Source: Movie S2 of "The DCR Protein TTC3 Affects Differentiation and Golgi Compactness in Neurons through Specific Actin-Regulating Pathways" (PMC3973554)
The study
The authors use rat hippocampal neurons in primary culture, taken from embryonic day 18.5 brains, to test how the level of TTC3, a protein encoded in the Down syndrome critical region, relates to early neuronal differentiation, the actin cytoskeleton and Golgi organization.

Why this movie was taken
It follows one living neuron electroporated (nucleofected) before plating with a TTC3-expressing plasmid (GFP-TTC3 under a CMV promoter in the related experiments). A companion movie shows a neuron with a GFP control plasmid. This is a single greyscale panel in phase contrast, 63x oil objective, with no fluorescent marker shown; the bright rim around the cell is the usual phase halo. Cultures were left about 6 h before recording. The recording is stated to last 14 h; the methods give 12 frames per hour, which does not match the 281 frames in the file, so the exact interval is unsure. No scale bar or printed clock is visible in the frames supplied.

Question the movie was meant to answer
How do the shape of the cell body and any processes of a neuron given the TTC3 plasmid change over the hours of recording?

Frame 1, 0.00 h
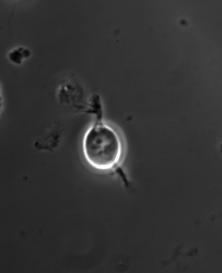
The neuron has already broken its symmetry, about 6 h after plating: a thick process leaves one pole of the rounded soma and splays into fine side branches toward a granular, slightly defocused body (another cell or a remnant, perhaps not attached), while a shorter, unbranched one, a little over half a soma long, leaves nearly the opposite pole. The soma still stands tall, as its strong phase halo shows, and the dark spot inside is probably a nucleolus, so the cell looks intact and attached at an early neurite-forming stage. Neither process is clearly an axon yet.

In cultured hippocampal neurons generally, dissociated cells first spread actin-rich lamellipodia and filopodia. Microtubules then invade these sites and stabilise them as minor neurites, which extend and retract until one outgrows the rest, usually after a day or so. Growth cones need dynamic actin at the tip, low enough contractility behind it, and membrane supplied partly through the Golgi.

The experiment asks whether extra TTC3 disturbs that balance. Earlier work suggested that TTC3 inhibits neuronal differentiation through RhoA and Citron kinase, and RhoA-ROCK signalling can restrain neurites by acting on actin assembly through profilin IIa (PMC9239942), besides raising actomyosin tension. Expression cannot be checked here without the fluorescent channel, and one frame cannot say whether these processes are growing or withdrawing.

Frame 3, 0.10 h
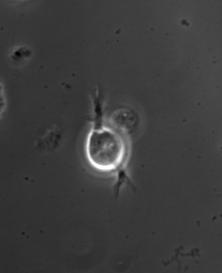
The neuron is remodelling both processes within minutes, while their bases stay at the same two poles. The upper one first collapses to a short, splayed stump, then re-extends as a longer, tapering process with a fine tip. The lower one changes from a single shaft to a fork. A faint fan of fine protrusions also appears along one flank of the soma and is gone again by now.

Such fast reversal suggests shafts built mostly of dynamic actin, with few stable microtubules; the persistent bases probably mark adhesions or early microtubule entry. This is exploratory growth and withdrawal, typical of young neurites, and shows no lasting TTC3-linked retraction yet. The focus has shifted, so small gains at the tips are uncertain.

The granular body beside the upper process is gone within one frame, and a similar one now lies against the opposite flank of the soma. It was therefore probably an unattached cell or remnant that drifted and settled, not a fixed target for the branches.

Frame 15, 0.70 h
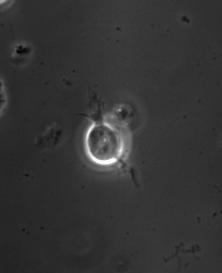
The neuron keeps rebuilding both neurites without net outgrowth. The upper one lengthens to a tapered spike by 0.20 h, collapses by 0.30 h to a stump with thin, splayed protrusions, regrows by 0.35 h into a spike that is bent and long by 0.45 h, and collapses again by 0.65 h. It is now a ragged shaft with a side filopodium, no longer than at the start. The lower one alternates between a fork, a bent process and a straight shaft that reaches almost a soma length at 0.50-0.55 h, then splits into faint spikes. Its current thin, beaded stretch behind a denser tip could mean thinning or poor focus.

Both bases persist through each collapse, so adhesions or a few microtubules probably anchor them while actin turns over distally. Repeated regrowth shows that protrusion still works. Excess RhoA-driven contractility could contribute to the failure to consolidate, but ordinary young neurites also behave this way. The soma stays tall and rounded, without spreading.

The granular body that settled against the flank now holds its place. Since it was not there when recording began, it is probably another cell or a remnant that has stuck, rather than a lobe of this neuron.

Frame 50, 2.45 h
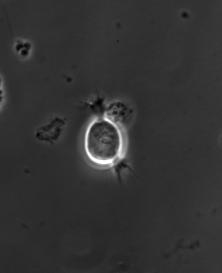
The neuron has traded longer shafts for short, splayed actin-rich tufts at both poles. The lower process loses its single long shaft, splits into two or three thin spikes by 1.60 h, and ends as a compact base with short filopodia. The upper one still protrudes strongly: by 1.85 h it sends out two slender spikes at nearly right angles, but both are gone by 2.15 h and a dense stump remains.

Both poles now reach less far than at 0.70 h. The spikes probably contain bundled actin that few microtubules enter, so they are not consolidated into neurites. Net retraction fits raised RhoA/Citron kinase tension, but an ordinary swing between protrusion and withdrawal is not excluded.

A bright globule sits at the upper neck for about half an hour, from 1.00 h until 1.50 h, and is almost gone by 1.60 h; it may be a contractility-driven bleb or a vacuole. The soma stays tall and intact, with the granular body still attached, so this is not collapse of a dying cell.

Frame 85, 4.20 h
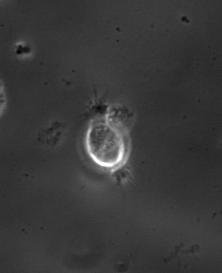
The neuron stays stuck in repeated protrusion and withdrawal, and neither pole consolidates a neurite. The lower process fans into three spikes at 2.75 h, shrinks to a compact stub by 3.30 h, throws out one long, thin spike by 3.90 h, and is a small, rounded tuft with short radial filopodia at 4.20 h. The upper pole follows a similar course, including a slender spike at 3.90 h that has since largely shortened. Focus is softer from 3.90 h than earlier but similar at 4.20 h, so these withdrawals are probably real.

Actin assembly therefore still works; what seems to fail is stabilisation, probably because microtubules do not follow or contractility pulls the spikes back. High RhoA tension would fit, but is not shown.

The soma remains tall. The softer halo near the upper pole and the wider pale band along the flank are no evidence of flattening: the band was just as wide at 0.70 h, when focus was equally soft, and narrowest at 2.45 h, when it was sharpest.

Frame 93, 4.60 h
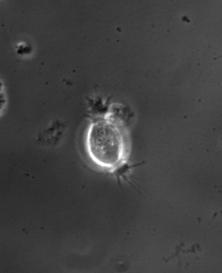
The neuron keeps making filopodia at both poles without turning any into a neurite. From the lower tuft, one hair-thin filopodium reaches nearly a soma length by 4.35 h, is half that by 4.40 h and gone by 4.45 h. By 4.60 h the same tuft has put out several straight spikes in new directions, one of them thicker and pointing sideways. The upper tuft does the same a few minutes later: at 4.50 h it bursts into a crown of thin filopodia about half a soma long, which are short again by 4.55 h.

Growth and loss within a few frames suggest bundled actin that polymerises at the tip and is pulled back or disassembled before microtubules stabilise it. The dense bases persist, so the block probably lies in consolidation rather than initiation. RhoA-driven tension remains a candidate, not a demonstrated cause.

Granules in the soma change position between frames, as expected of living cytoplasm, though focus adds to this. The pale band along the flank varies with focus, so it cannot be taken as a spread cytoplasmic margin.

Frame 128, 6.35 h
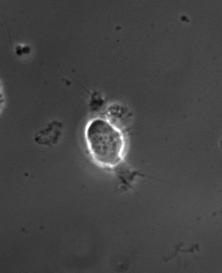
The neuron begins to spread along its own axis while its actin spikes keep cycling. Both dense tufts creep outward, each by about a tenth of a soma length, and leave grey, spike-free cytoplasm behind them, at the upper pole by 5.20 h and at the lower one by 5.90 h. Their shapes still turn over: the lower tuft shrinks by 4.90 h, broadens by 5.20 h, sends out a wedge-shaped spike by 5.50 h, is compact at 5.75 h and is now a splayed patch with one hair-thin filopodium, while the upper one is a wide fan at 5.75 h and then a dense clump. The poles do not extend and withdraw in step, so local actin turnover probably sets each cycle.

From about 5.7 h the soma follows its upper tuft. Its upper edge advances, the cell body lengthens by about a sixth, and the upper gap shrinks. The halo closes across that pole between 5.60 and 5.90 h, and a smooth, dark, granule-poor zone, perhaps the nucleus, appears there. Pulling by the adherent tuft or internal cytoskeletal forces could move the contents; RhoA involvement is a guess.

Fine filopodia also leave the flank near the granular body at 5.20-5.75 h and again around 6.30 h, so protrusion is not confined to the poles.

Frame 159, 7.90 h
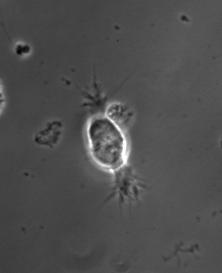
The neuron lengthens its soma quickly and opens a short neck at the lower pole. The cell body gains about a tenth in length by 6.65 h, mainly because its upper edge catches up with the upper tuft. At the other pole the soma edge stays put while the dense tuft moves away from it, so a grey, spike-free zone separates them, visible by 7.00 h and clear at 7.65-7.75 h. Cytoplasm is probably filling ground already explored by filopodia; whether microtubules enter cannot be seen.

The spikes still turn over. The upper tuft opens from a dense clump into a fan of thick spikes by 7.65 h and adds longer, hair-thin filopodia by 7.90 h. The lower one throws out a sideways spike at 7.10 h, pulls it back, then spreads into a broad, many-spiked fan. Both fans are wide now, but over the whole interval the two poles do not rise and fall together, so this need not be one cell-wide signal.

The soma also deforms: a notch forms on one side from about 7.00 h, and by 7.40-7.65 h it and a transverse line mark a shallow waist, largely relaxed by 7.90 h. Local cortical actomyosin tension could do this, though the line may be a nuclear edge; TTC3's role remains untested here.

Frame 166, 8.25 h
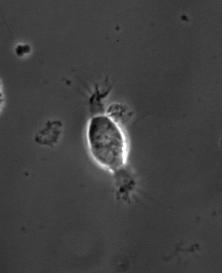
The neuron keeps cycling its actin spikes at the ends of smooth, spike-free necks. The lower neck, already open before this interval, persists while the tip beyond it narrows, fans out by 8.10 h, clumps by 8.15 h, fans again and ends compact. The tip first advances, reaching its farthest at 8.00 h, then slips back part of the way by 8.25 h. The upper tuft throws out a long V of spikes at 8.10 h, then rebuilds into a short fork above a similar grey neck, clearest at 8.25 h.

The neck is probably thin cytoplasm behind a growth-cone-like edge, where microtubules or organelles could enter, although phase contrast cannot show them. It may be an early step toward a neurite shaft, but the brief slip backward shows that consolidation is unproven.

The soma's lower end extends and tapers into this neck from about 8.00 h, and the halo stays open where they meet, consistent with low, continuous cytoplasm there. Its waist has smoothed out for now.

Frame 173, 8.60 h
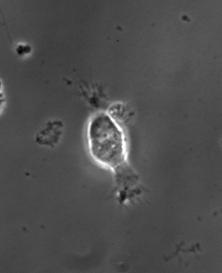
The neuron is now lengthening the smooth neck at its lower pole, the clearest step yet toward a neurite shaft. The spikes there still cycle, gathering around a dense core at 8.40 h and throwing out a sideways spray at 8.50–8.55 h. Over the same period, the dense tip shifts away from the soma and the grey, spike-free zone behind it roughly doubles in length. Filopodial reach hardly grows, so cytoplasm is probably filling ground already explored by actin spikes. Microtubules and organelles may be entering the neck, but it is still broad and could be a flat lamella that later withdraws.

The upper pole does not match this: its tuft keeps rebuilding, but the grey neck becomes indistinct and the soma halo closes across its base by 8.60 h. The poles may be starting to diverge, although half an hour is too short to call this polarisation.

The soma's lower end becomes blunter, and phase-bright granules, probably vesicles or vacuoles, persist there from 8.50 h. This partial advance weakens a complete TTC3-linked block on consolidation.

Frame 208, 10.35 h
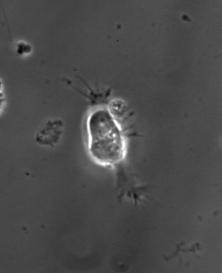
The neuron keeps its lower neck and gains only slightly in reach. The tip slips back after 8.60 h, holds for about an hour, then moves out again around 10.00 h to just beyond its earlier position; the neck has lasted more than two hours. It is now somewhat narrower and paler, and the soma halo nearly closes across its base. This could be a lamella condensing into a shaft around microtubules, or cytoplasm draining back. The upper tuft still cycles, with long filopodia at 9.50-9.75 h and again now, but gains no shaft.

Actin assembly also breaks out away from the poles, on both sides of the soma. At 10.00 h a cluster of spikes springs from the notched side and is reduced to stubs within minutes, while the flank below the granular body carries fine spikes that have become several clear ones by 10.35 h. The granular body beside them has become smaller and rounder.

The waist returns from about 9.20 h and persists, with phase-bright granules gathering near it, probably vesicles or vacuoles beside the nucleus. Sustained cortical tension could cause it, but TTC3's role is untested here.

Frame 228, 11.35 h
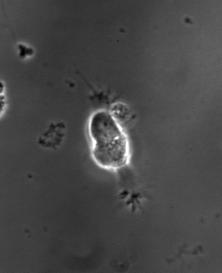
The neuron has again failed to turn its lower neck into a stable shaft. The neck broadens beneath a spiked fan by 10.50 h, then loses both reach and density: by 10.85-11.00 h its sheet is faint and its small tip has drawn back by about a quarter of a soma length from its farthest at 10.40 h. A single dark strand crosses the faint sheet at 10.95 h only. The sheet is distinct again by 11.05-11.10 h, a dense, rounded knot forms at the tip at 11.20 h, and it reopens as a splayed cluster of short spikes. A lamella that drains and refills, perhaps anchored by persistent adhesions, fits this better than a microtubule-filled shaft.

The upper tuft keeps exchanging spikes without gaining a shaft, including a long sideways one at 10.80 h, and the flank spikes largely disappear by about 10.80 h, so lasting protrusive activity remains polar.

The soma lengthens a little further and its waist deepens into a one-sided notch from about 10.80 h. Uneven cortical actomyosin tension is plausible, but an arc across the soma at 11.00 h could be the nuclear edge, so the contour may also reflect an off-centre nucleus. Granules collect opposite and below the notch. TTC3-driven RhoA signalling could favour tension, but remains untested here.

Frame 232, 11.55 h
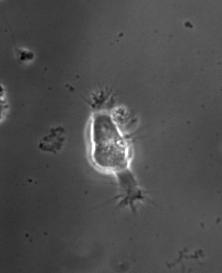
The neuron keeps reorganising its lower neck within minutes, without lasting gain in reach. The sheet looks reduced to a narrow, dark strip at 11.45 h, in one frame only and during a focus change, and is a wider, sharper-edged neck by 11.55 h, while its tip swings sideways and reopens as a fan with long, thin filopodia. This could be a lamella pulled in and re-spread between adhesions, but one frame is thin evidence. The upper tuft loses its single long filopodium by 11.40 h and rebuilds as a dense fan close to the soma.

A third protrusive site reopens on the flank below the granular body: the soma halo breaks there at 11.45 h, and short spikes follow by 11.50 h and persist. A ring-like, phase-bright vacuole or vesicle lies just inside by 11.55 h, though nothing shows it supplies membrane.

The opposite notch looks shallower from 11.50 h, but this coincides with the focus change, so it does not show that cortical tension has eased. A TTC3 effect cannot be separated here from ordinary actin cycling.

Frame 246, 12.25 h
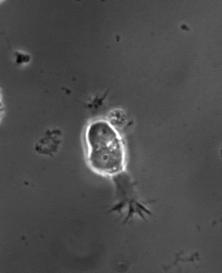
The neuron makes a small gain at its lower pole while its upper tuft shrinks. The lower neck fills into a broad, granular sheet by 11.85-12.00 h, clearly denser than half an hour earlier; its tip gathers into a dense clump by 12.15 h, and by 12.25 h thick spikes splay out again, slightly farther from the soma than before. Persistent adhesions probably let the sheet refill and edge forward, but advances of this kind have been lost before, so this is not yet a stable shaft.

The upper tuft loses its broad, dark base and dwindles to a small cluster of spikes, leaving a pale gap between it and the soma. The soma's own edge there hardly moves, so the gap comes from loss of the tuft's base rather than from withdrawal of the cell body. Any remaining link must be thin, perhaps a drained lamella.

The flank spikes fade, and brief protrusions appear opposite them at 11.95 and 12.15 h, gone by 12.25 h. The notch on that side stands out clearly once focus recovers at 11.95 h, so the waist has probably been there throughout. Bright granules, of unknown identity, gather at the waist between two smoother lobes; cortical tension or the nucleus's position could explain the shape.

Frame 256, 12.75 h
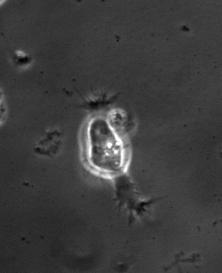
The neuron holds its lower neck but adds little lasting reach. The spiked fan gathers into a dense clump nearer the soma by 12.35 h, and the neck then re-extends behind a tip that swings sideways at 12.60 h and points outward again at 12.65 h. By 12.75 h the neck is somewhat narrower and darker than at 12.25 h, with short spikes along its sides. The darkening suggests more cytoplasm in the neck, a possible step toward a shaft, but the lateral protrusion suggests that much of it is still lamella.

The upper tuft keeps cycling across its gap and ends as a wide fan of fine filopodia, so a thin link to the soma probably persists, supplying actin and energy. Focus shifts at 12.75 h, exaggerating this fan and the soma's apparent narrowing.

Bright granules line up across the waist at 12.35 h, then lie mainly in the lower half, while the smooth upper lobe keeps its dark spot. This lobe is probably the nucleus, with organelles lying toward the lower neck. The waist could therefore partly trace the nuclear edge, weakening the need for cortical tension.

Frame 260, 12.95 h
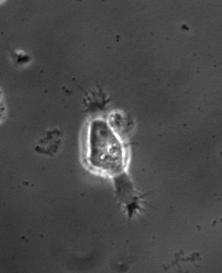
The neuron keeps reorganising actin at the end of its lower neck while the neck stays in place, so the turnover is mainly at the tip. The long sideways spike has gone by 12.80 h, the tip opens into a splayed fan at 12.85 h, and it then gathers into a dense star of short filopodia with no net gain in reach. The spikes along the neck's sides largely disappear, leaving smoother edges around a dark core. This could be the start of shaft-like behaviour, but similar smooth phases have reversed, so microtubule consolidation remains a guess.

The upper tuft contracts from its wide fan by 12.80 h, extends a hair-thin filopodium at 12.90 h, and ends as a short crown close to the soma. Fine spikes show briefly below the soma at 12.80 h, and one stands out on the flank at 12.95 h, so minor protrusion continues away from the poles.

The soma looks like a wedge, narrow around the probable nucleus and wider below, where bright granules shift and spread. The sharper taper came in with the focus change at 12.75 h and lasts as long as the doubled halo, so it may be largely optical; no new contraction need be assumed.

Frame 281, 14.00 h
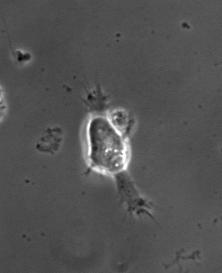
The neuron ends the recording, about 20 h after plating, with a persistent, denser lower neck but no elongated neurite. The neck lasts the whole hour and is about twice as dark as at 11.50 h in similar focus, so cytoplasm has probably thickened in it. Its tip keeps turning over: it fans out by 13.30 h, throws a long spike sideways at 13.55 h, compacts by 13.75 h and sends thick spikes outward at 13.80 h. By 14.00 h the neck is a granular column less than half as wide as the soma, with a curved sideways filopodium and only a slight gain in reach. This is the most shaft-like state so far, though microtubules cannot be seen and the neck is still short. The upper tuft also cycles in place, with a long, thick spike at 13.35-13.40 h, ending as a paler, short fan.

Actin protrusion reopens away from the poles. Opposite the granular body, separate spikes come and go at 13.20-13.45 h, another breaks the soma halo at 13.80 h, and a stub remains at 14.00 h. A long flank filopodium near the granular body at 13.75-13.80 h is equally brief.

The soma broadens into a smoother ovoid, with granules gathered toward the neck. Protrusion thus remains vigorous but rarely consolidates, compatible with excess TTC3-RhoA signalling, though only comparison with control neurons could show that.

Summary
A young neurite forms when actin spikes explore, adhesions hold the ground, and microtubules and organelles enter behind them. This neuron explored well but consolidated little and late. At 0.00 h it had a thick, branched process at one pole and a thin one nearly opposite. Both collapsed and regrew within minutes, and by 2.45-4.20 h only short, filopodia-rich tufts remained. Their sites persisted, so adhesions or a few microtubules probably anchored them.

From about 4.5 h both tufts crept outward even though each spike lasted only minutes. At the upper pole the soma followed, lengthening from 5.7 h and largely closing the gap. At the lower pole the soma edge first stayed behind, so a smooth neck opened, visible by 7.00 h. Its tip advanced about half of the soma's starting length by 8.60 h, almost stalled until 11.5 h, including a partial withdrawal at 10.85-11.05 h, then edged outward again while the neck darkened (12.00-14.00 h). At the end its spikes reached roughly twice as far from the soma as the lower process at 0.00 h. The soma changed from a rounded oval to a waisted, elongated body nearly half as long again, still tall and haloed.

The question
The movie answers the descriptive question clearly for this cell. The two initial processes (0.00 h) shrank to tufts (4.20 h); one regained a wide, slowly advancing neck (8.60, 14.00 h), the other stayed a tuft near the soma. No long, thin neurite or identifiable axon formed by about 20 h after plating, and the cell did not flatten or die. The companion neuron given GFP plasmid already had two smooth shafts at its first frame, about three quarters and just over one soma length long, and both grew to nearly three soma lengths in a recording of similar length. The contrast fits impaired neurite extension with extra TTC3. Other work links TTC3 to RhoA and Citron kinase, and reports rescue of the neurite defect by blocking RhoA or ROCK or by lowering profilin IIa, which points to altered actin assembly (PMC9239942); actomyosin tension may add to it. This movie shows neither. It is one cell against one, the control started ahead, expression is not visible here and the interval is uncertain, so attribution needs many neurons.

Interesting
1. The lower tip advanced steadily from 4.5 to 8.60 h while its filopodia appeared and vanished within minutes (4.35-4.60, 7.65-8.60 h). Adhesions may ratchet the tip forward, with thin cytoplasm filling in behind. The advance is fairly certain, the mechanism a guess. Imaging labelled actin, microtubules and paxillin, then adding a ROCK inhibitor, would test it.

2. The neck became about twice as dark between 11.50 and 13.00 h, while phase-bright granules came to lie in the half of the soma facing it, with the smooth probable nucleus opposite (12.35-14.00 h). Organelle polarity may precede or follow neurite choice. The positions are moderately certain, the identities unknown. Nuclear, Golgi, centrosome and microtubule markers would show which moves first.

3. The granular body was not at the flank at 0.00 h, arrived by 0.10 h and then stayed, becoming smaller and rounder (4.20 versus 10.35 h), and the flank just below it repeatedly made spikes (5.20, 10.35, 11.55, 13.75 h). It is probably another cell or a remnant that stuck, and contact with it may favour local protrusion. Confidence is low, since spikes also appeared on the opposite side. A membrane dye with DNA and viability stains, and neurons with and without such contacts, would test this.

